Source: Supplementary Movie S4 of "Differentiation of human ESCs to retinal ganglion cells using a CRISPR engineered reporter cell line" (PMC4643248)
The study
The authors insert a membrane-targeted mCherry reporter after the BRN3B gene in H7 human embryonic stem cells (line A81-H7), differentiate the cells in adherent culture towards retinal ganglion cells (RGCs), sort the mCherry-positive cells by FACS and characterise them.

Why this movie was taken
It is part of the physiological characterisation of the sorted cells. Cultures were sorted on day 45 of differentiation, kept for 6 more days, then loaded with the calcium-sensitive dye Fluo-4AM (green, brighter when intracellular calcium rises) for 60 min at room temperature, washed and imaged in physiological salt solution. No exogenous stimulus was applied. Single panel, fluorescence, EVOS FL Auto system, 20x objective, one image every 3 s; 61 frames, so about 3 min if each frame is one image. No clock or scale bar is visible in the frames supplied. The mCherry reporter is not shown as a separate colour.

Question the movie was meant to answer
How does intracellular calcium behave over time in the sorted cells when they are left unstimulated?

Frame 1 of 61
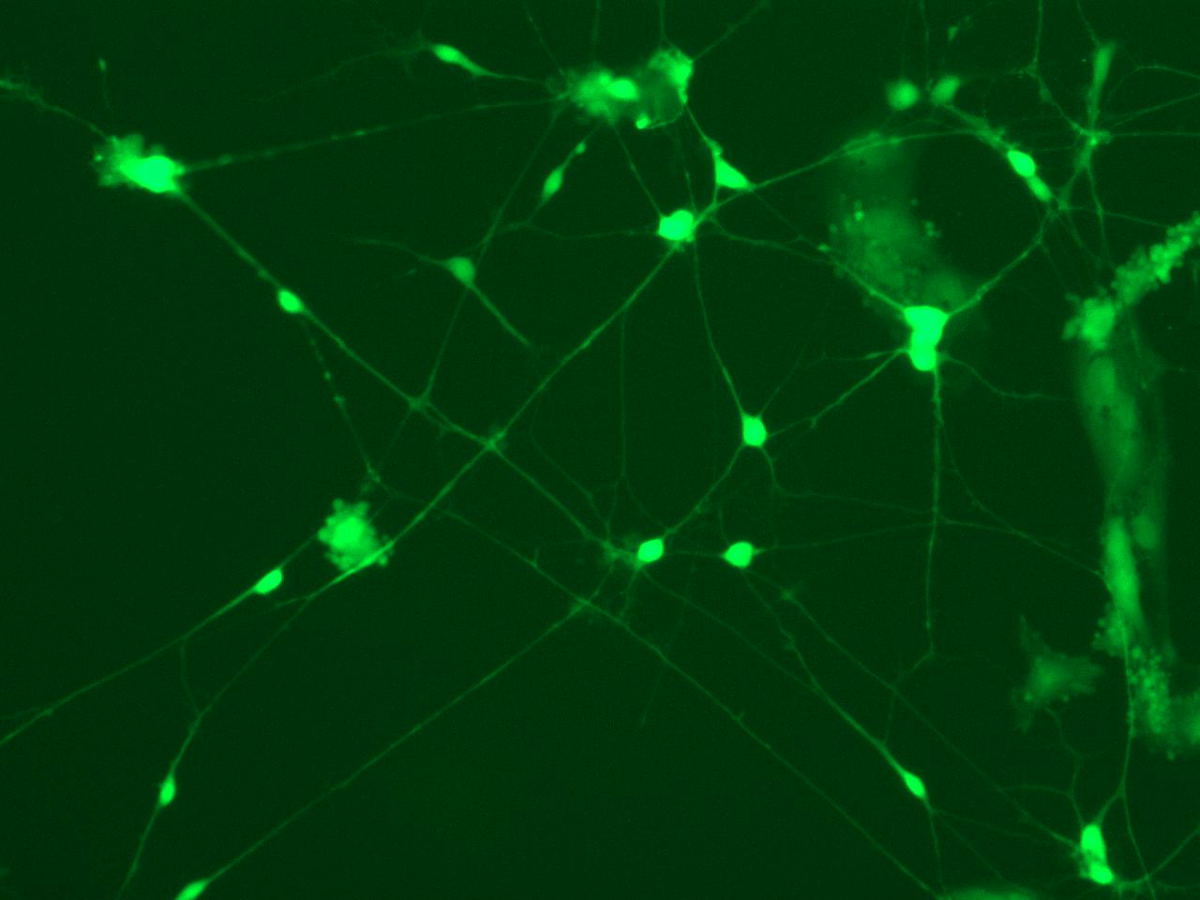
These sorted BRN3B-reporter cells have rebuilt a sparse neuronal network in the six days since FACS. Compact somata extend long, thin neurites, some beaded, which cross, bundle and reach other cell bodies; the paired somata in the close-up send out several branching processes. This morphology fits young RGC-like neurons, although contact alone does not show that they have synapses. The ragged, granular clumps are probably aggregated or dying cells, and the broad, diffuse bodies may be flat non-neuronal cells or out-of-focus material.

Living cells cleave Fluo-4AM with esterases and trap the dye, so filled somata and neurites indicate active esterases and largely intact membranes. Neurons normally hold cytosolic calcium near 100 nM by pumping it out or into the ER. Depolarisation opens voltage-gated channels and calcium enters; ER stores can add more. In developing retina, RGCs fire spontaneously, driven largely by network waves.

With no stimulus, the recording asks whether these cells generate calcium transients themselves, and whether neighbours rise together. Sampling every 3 s can catch slow transients but not single spikes. This frame gives only a baseline: a bright soma may hold more dye or be thicker rather than have high calcium, and the brightest may be near saturation, hiding further rises.

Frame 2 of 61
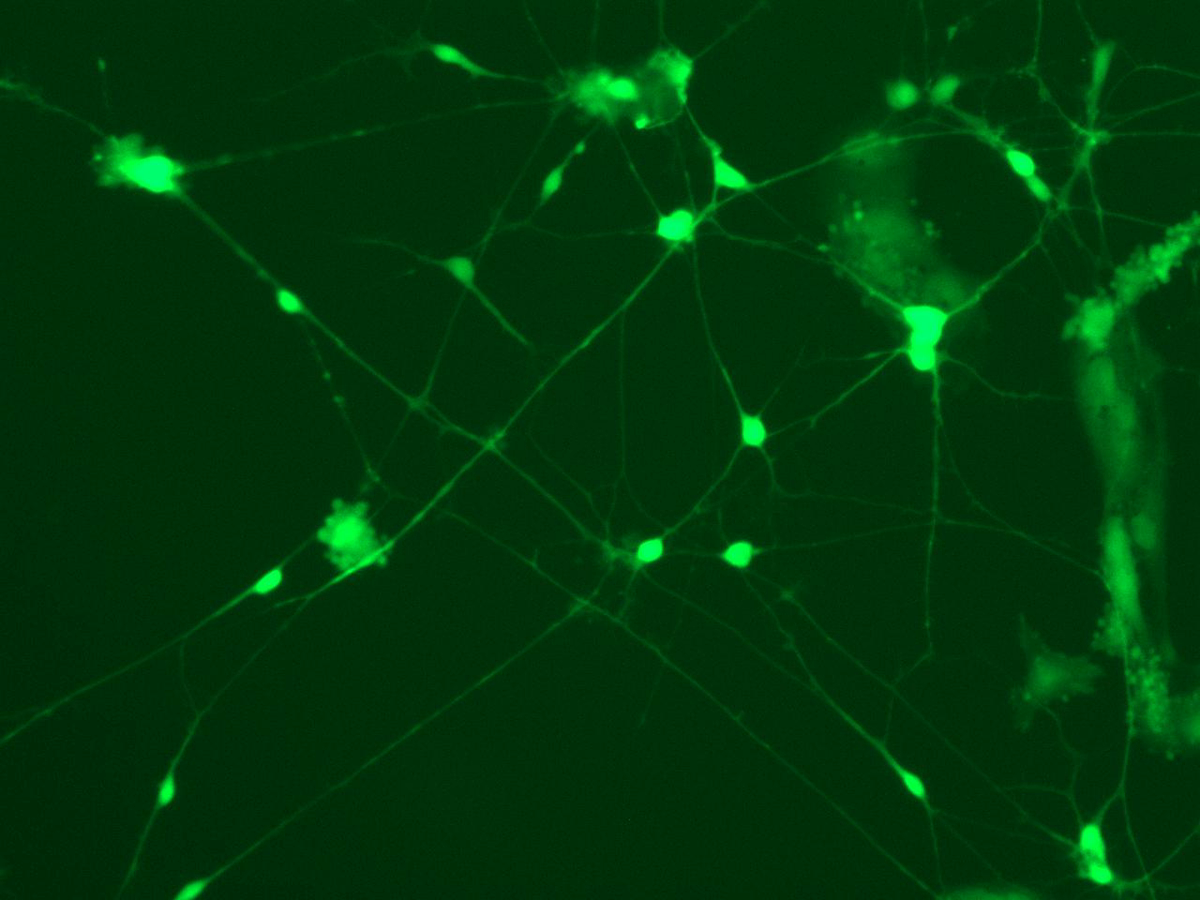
Parts of the network are already active in the first 3 s. The long neurite running between the bright neuron below the upper aggregate and the granular clump brightens by roughly a quarter in its part near the clump. A rise this fast along an existing process fits a burst of spikes opening voltage-gated calcium channels, although ER release is possible. Meanwhile the neurites leaving the second aggregate, at the far end of the beaded neurite, are fading, as if calcium were being cleared after a burst that began before the recording. The two changes run in opposite directions in the same pair of images, so a focus or lamp shift cannot explain both; the whole field, background included, dims by about 5%, which is not biological.

The paired neurons, the single neuron beside them and their processes show no clear rise. Transients evoked by a burst typically rise in well under a second and take seconds to decay, so a large one starting here should still be visible in the thin processes. Near-saturated somata could hide one, and single spikes could pass unseen. Two images say little about how often these cells fire.

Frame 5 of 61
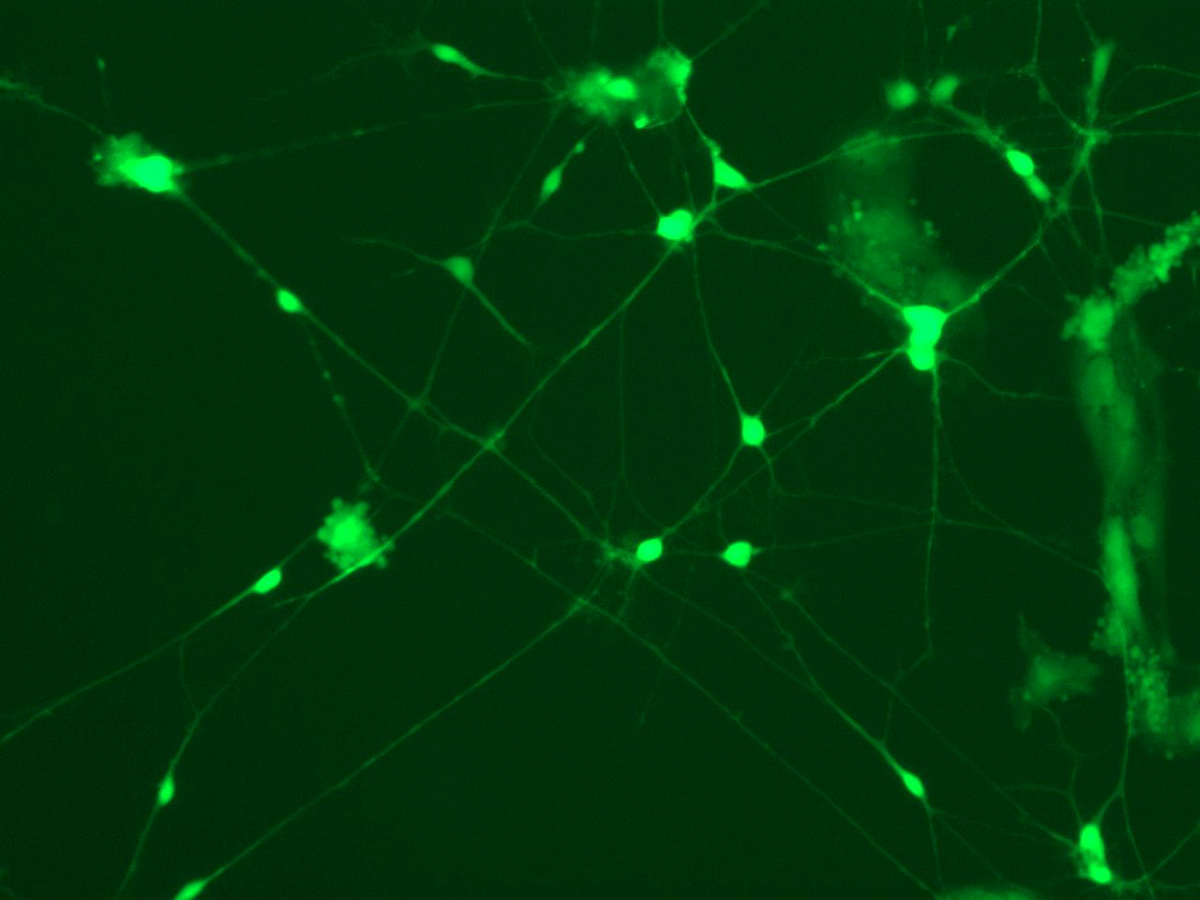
One of the paired neurons now shows a spontaneous calcium rise. Its processes show no rise through about 9 s, then the one running toward the neighbouring single neuron brightens by about a fifth within 3 s. Its continuation past that neuron rises too, well beyond into the neurites on the far side, and so does the process leaving the pair in the opposite direction. Growth could not add such a length in 3 s, so one long existing neurite path, running through the pair, has probably filled with calcium almost at once.

The likeliest cause is a burst of spikes travelling along the neurite and opening voltage-gated calcium channels, although ER release is possible. The thin process reveals what its near-saturated soma may hide. A focus shift is unlikely because most other neurites look unchanged, and the long neurite ending near the granular clump, which had risen earlier, is fading.

The single neuron's own thin branch does not rise, so the signal passes it without clear recruitment, and there is no network wave. With only one elevated time point, decay remains to be seen.

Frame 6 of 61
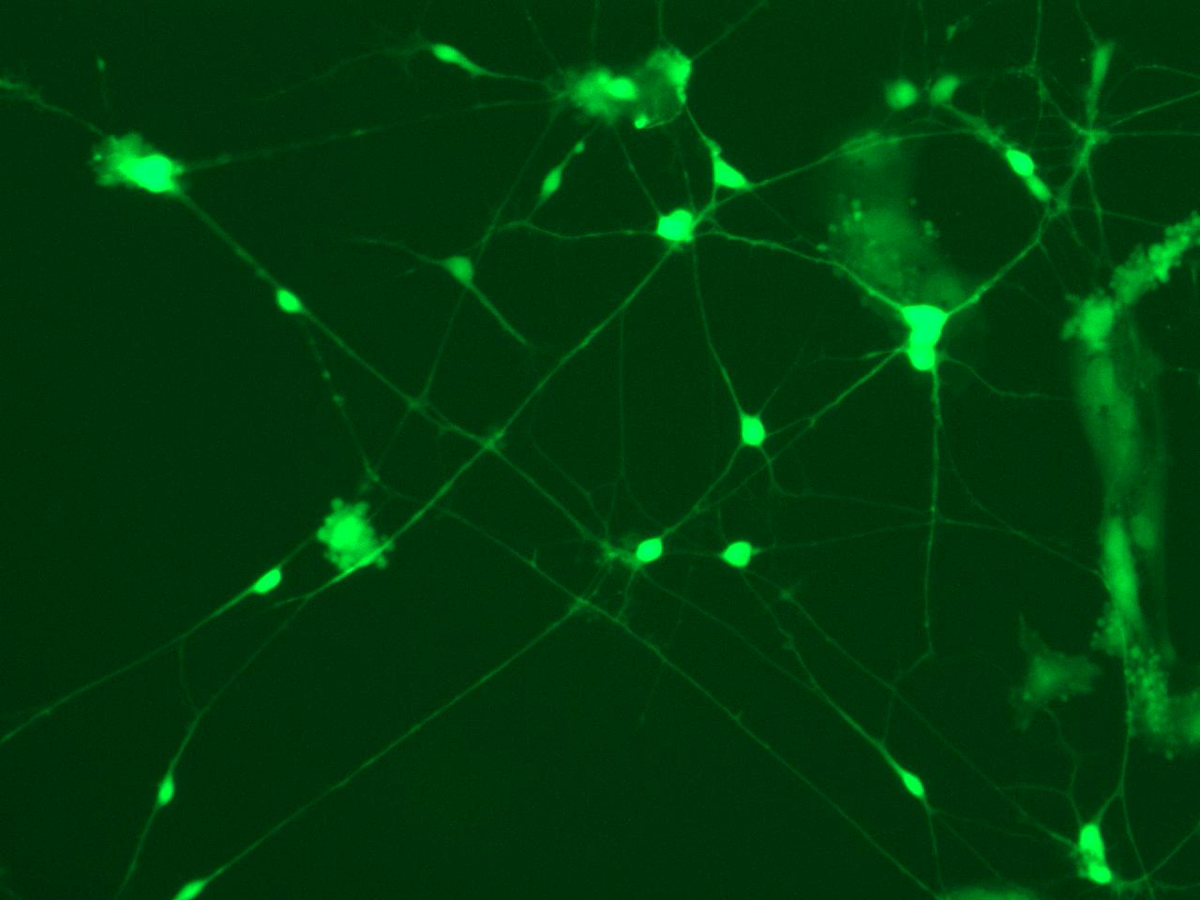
Calcium now rises in a second set of neurites. The process linking the paired neurons to the neuron on the far side of the granular material brightens by about a third within 3 s, the neurite leaving that neuron's opposite side rises even more relative to its dim rest level, and the pair's descending process rises modestly. The process that rose first remains elevated. The whole field also became several percent brighter in this image, background included, but these processes rise well beyond that shared step.

A rise on both sides of the linked soma could mean that this neuron and one of the pair fired within the same 3 s, through synaptic or gap-junction coupling or by coincidence. Against this, the linked neuron's long neurite toward the granular clump keeps fading. A simpler reading is that one of the pair fired and that its own long neurite runs past the linked soma, so both sides light together. Spike bursts and voltage-gated entry remain the likely source. Most other neurites do not rise beyond the shared step, so activity is local rather than network-wide.

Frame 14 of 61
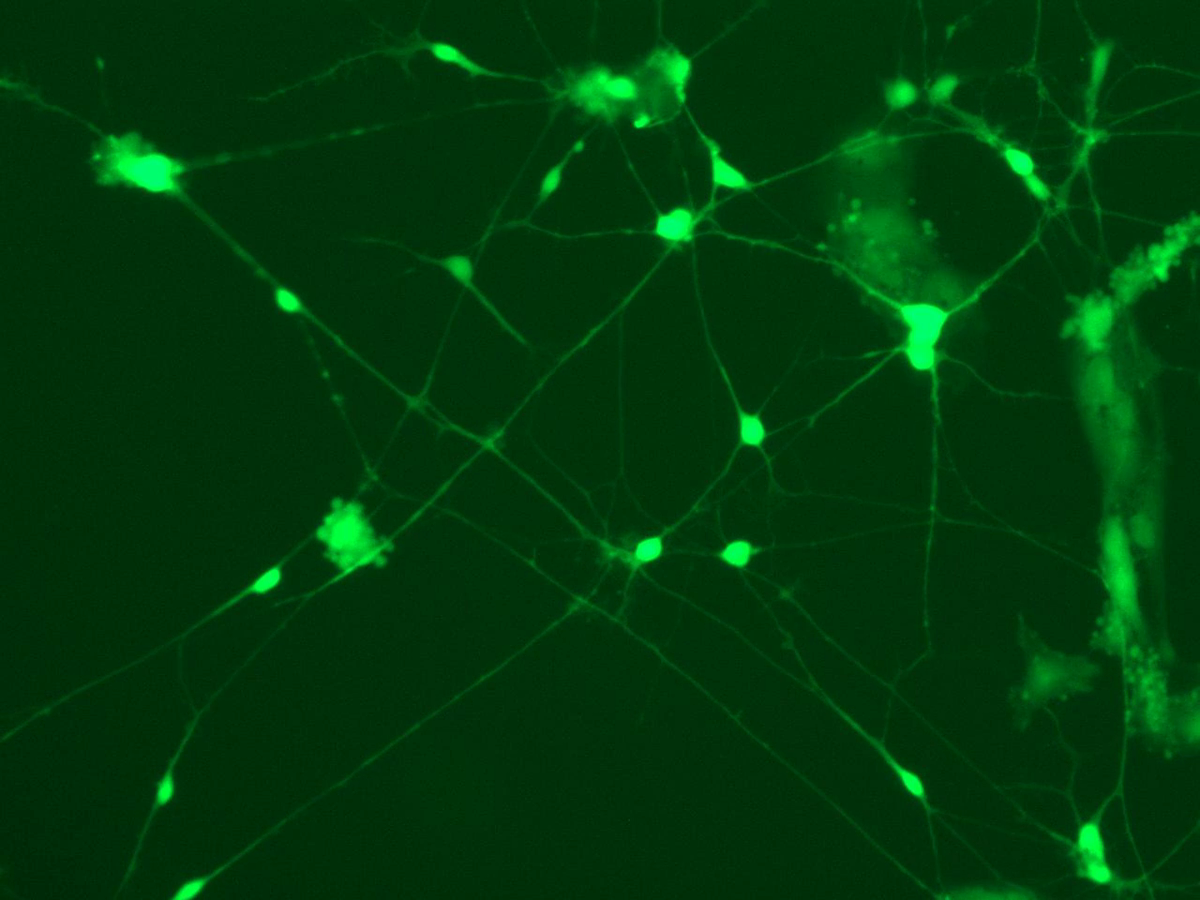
The pair's two sets of neurites recover at different speeds, and one fires again. The link to the neuron beyond the granular material loses half its rise in about 9 s, then brightens a second time 18 to 21 s after the first, together with the neurite on the far side of that neuron's soma. The process running past the single neighbouring neuron, by contrast, declines slowly and needs some 18 s to lose half its rise. Pumps, exchangers and ER uptake probably clear the calcium in both; the different decays suggest that these neurites belong to different cells of the pair, or differ in diameter and dye buffering. Recovery argues against membrane damage.

Other cells join in. The small neuron beside the upper aggregate rises within one 3 s step, its soma slightly and its fine outer neurite to about twice its resting signal. In the last image the second aggregate's neurites brighten, both the outer half of the beaded neurite and the process running toward the neurite crossing. These rises come 3 s or more apart in separate cells while other neurites fade, so the cells look active in turn, although slow spread through unseen connections remains possible.

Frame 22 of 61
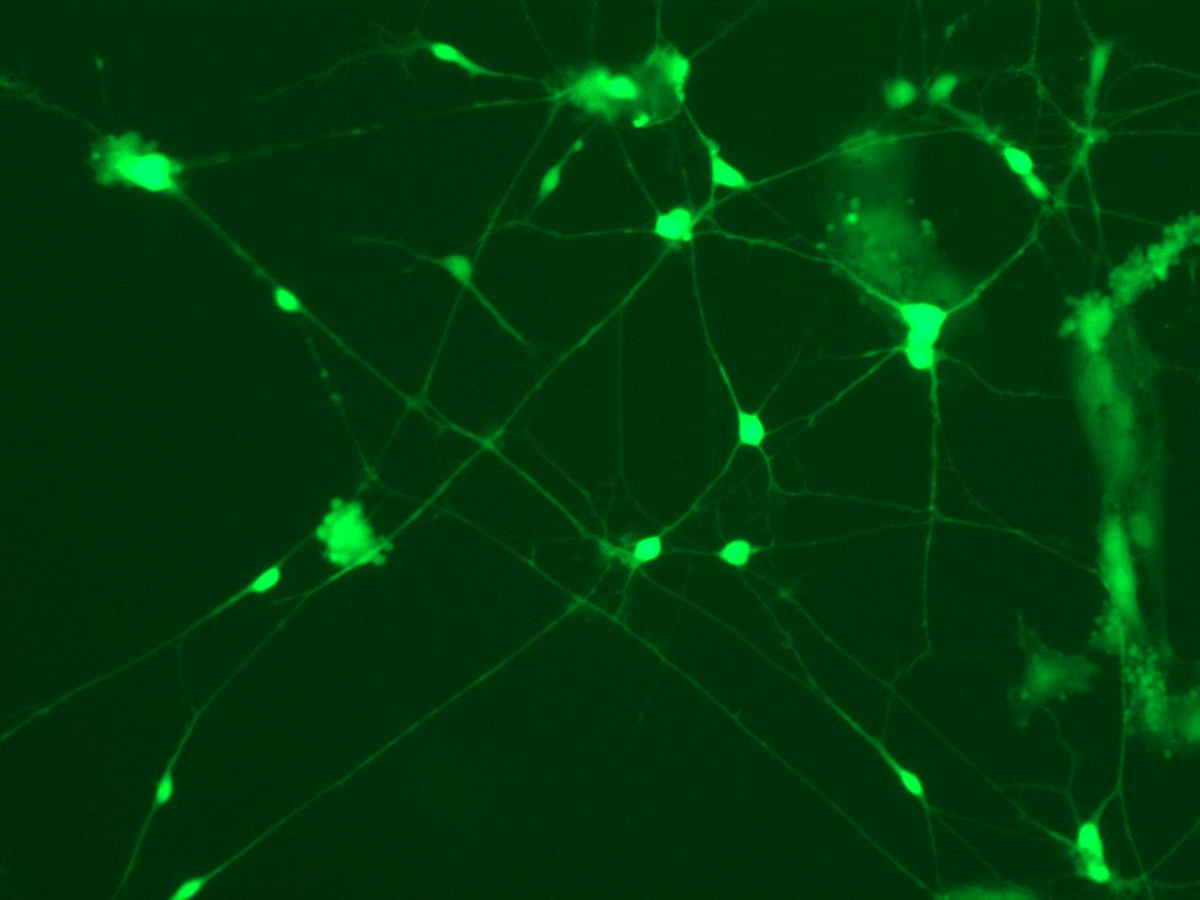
The single neuron next to the pair fires for the first time in the recording, and then again 15 s later. Within one 3 s interval the edge of its soma brightens with all its processes: the neurite rising to the neuron beyond, the thin lower branch, which almost doubles, and the one running the other way. A near-simultaneous rise through the whole cell is best explained by a spike burst opening voltage-gated channels. The branch loses half its rise in about 6 s, then rises again, so its raised level at the end comes from repeated firing rather than slow clearance.

The pair's link stays quiet during the first burst but fires in the same 3 s interval as the second. One coincidence out of two does not establish coupling.

Between these bursts a neuron in the upper aggregate becomes active: the neurite descending from it, its continuation along the crossing bundle and the inner half of the beaded neurite rise together, 9 s after the second aggregate's burst, and then fade slowly. The small neuron beside this aggregate rises slightly further and then dims. Different cells are mostly taking turns, with no shared wave.

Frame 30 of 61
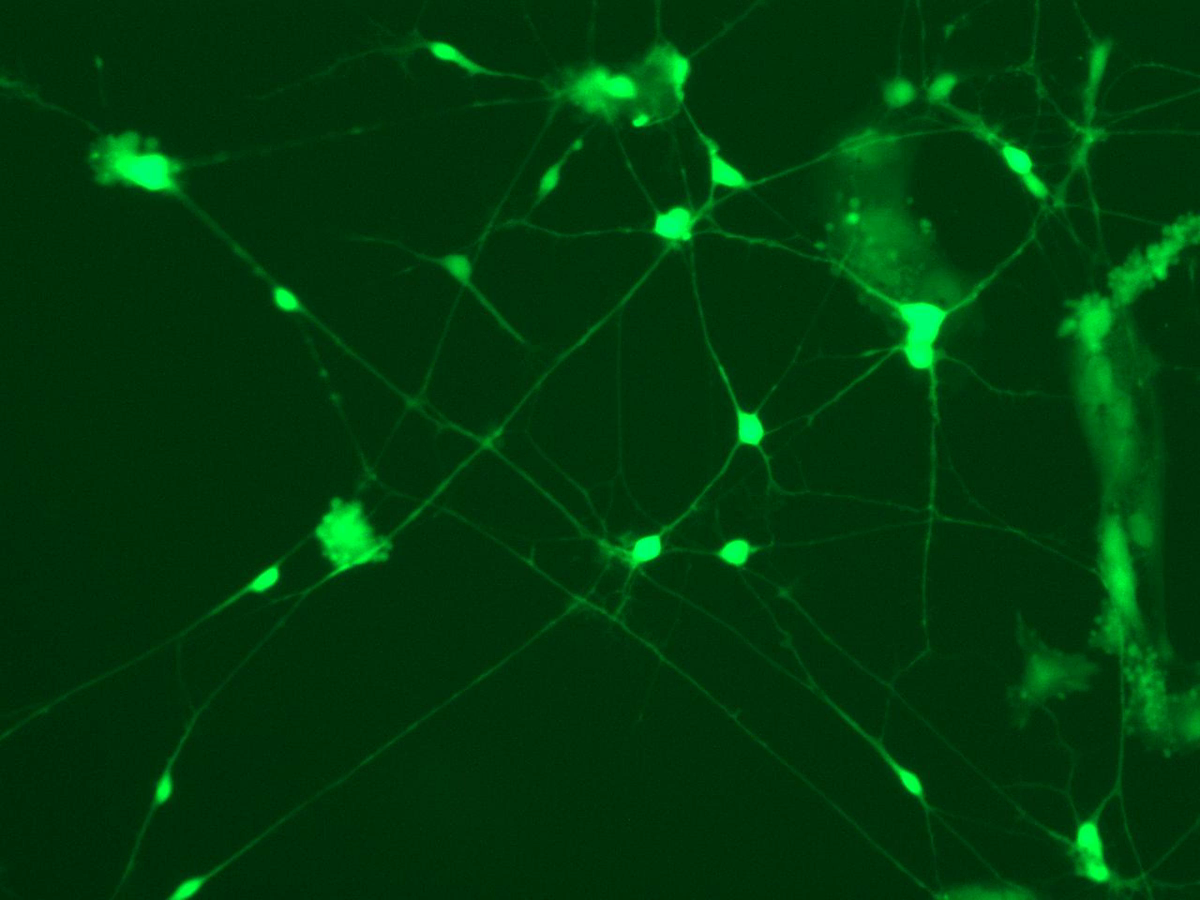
Several cells repeat their bursts in this interval, each at its own time. The long neurite between the bright neuron below the upper aggregate and the granular clump rises by about a third within 3 s, and the same rise continues round past that soma and down alongside the single neuron. One long neurite bundled with those of other cells would explain this path better than two cells firing together. The small neuron beside the upper aggregate rises in the same image, its second burst, about 36 s after its first.

Six seconds later the single neuron fires its third burst, and the soma below it that receives its process rises as well. The neurite set linking the pair to the neuron beyond the granular material shows a small rise at the start and a clear one 18 s later, again on both sides of the linked soma and in the pair's descending process. This recurrence strengthens the view that the set is one neuron of the pair.

Meanwhile the neurite descending from the upper aggregate and the beaded one dim, so calcium there is being cleared. Spike-driven entry is the likeliest source throughout. Activity is recurrent and staggered, with no network-wide wave, although brief events between images would be missed.

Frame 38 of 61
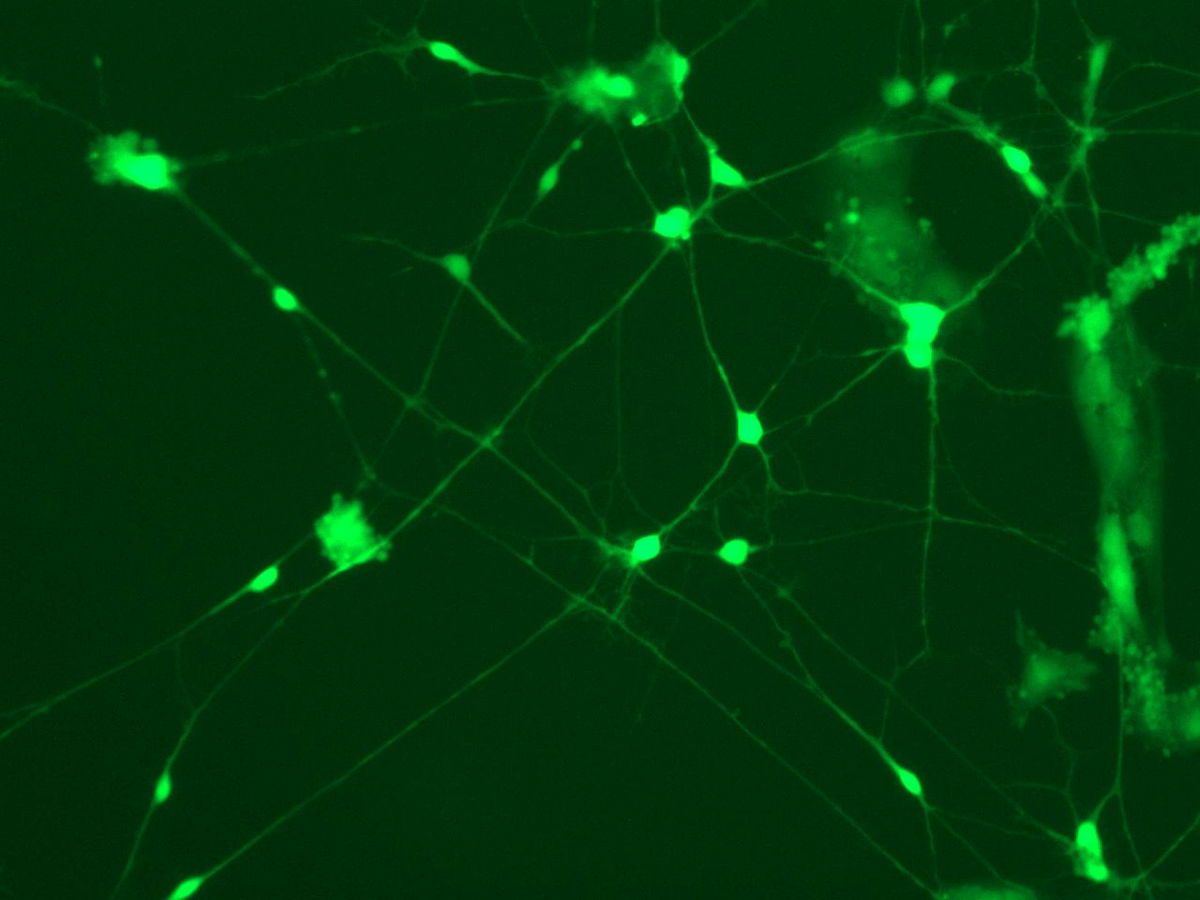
The single neuron next to the pair fires twice more, its fourth and fifth bursts, 12 s apart, each smaller in its thin branch than the earlier ones because calcium has not fully returned to rest. Such recurrence every 12 to 21 s points to repeated spiking in one cell, by intrinsic pacing or recurrent input. The small neuron beside the upper aggregate also rises again, about 18 s after its previous burst, with a smaller increase near the end.

The small neuron below the single neuron becomes active: its hooked process brightens by about half within 3 to 6 s, and a neurite descending from it rises over the next few images. The process on its other side does not follow, and its bright soma hides any matching change. The long neurite from the granular clump, which passes the bright neuron and the single neuron, rises modestly again over two images.

The neurite set linking the pair to the neuron beyond the granular material decays after its last burst and stays near rest, so this cell has fallen quiet while its neighbours fire. Opposite changes in the same field argue against a focus or lamp shift. The bursts remain staggered, and no wave crosses the network.

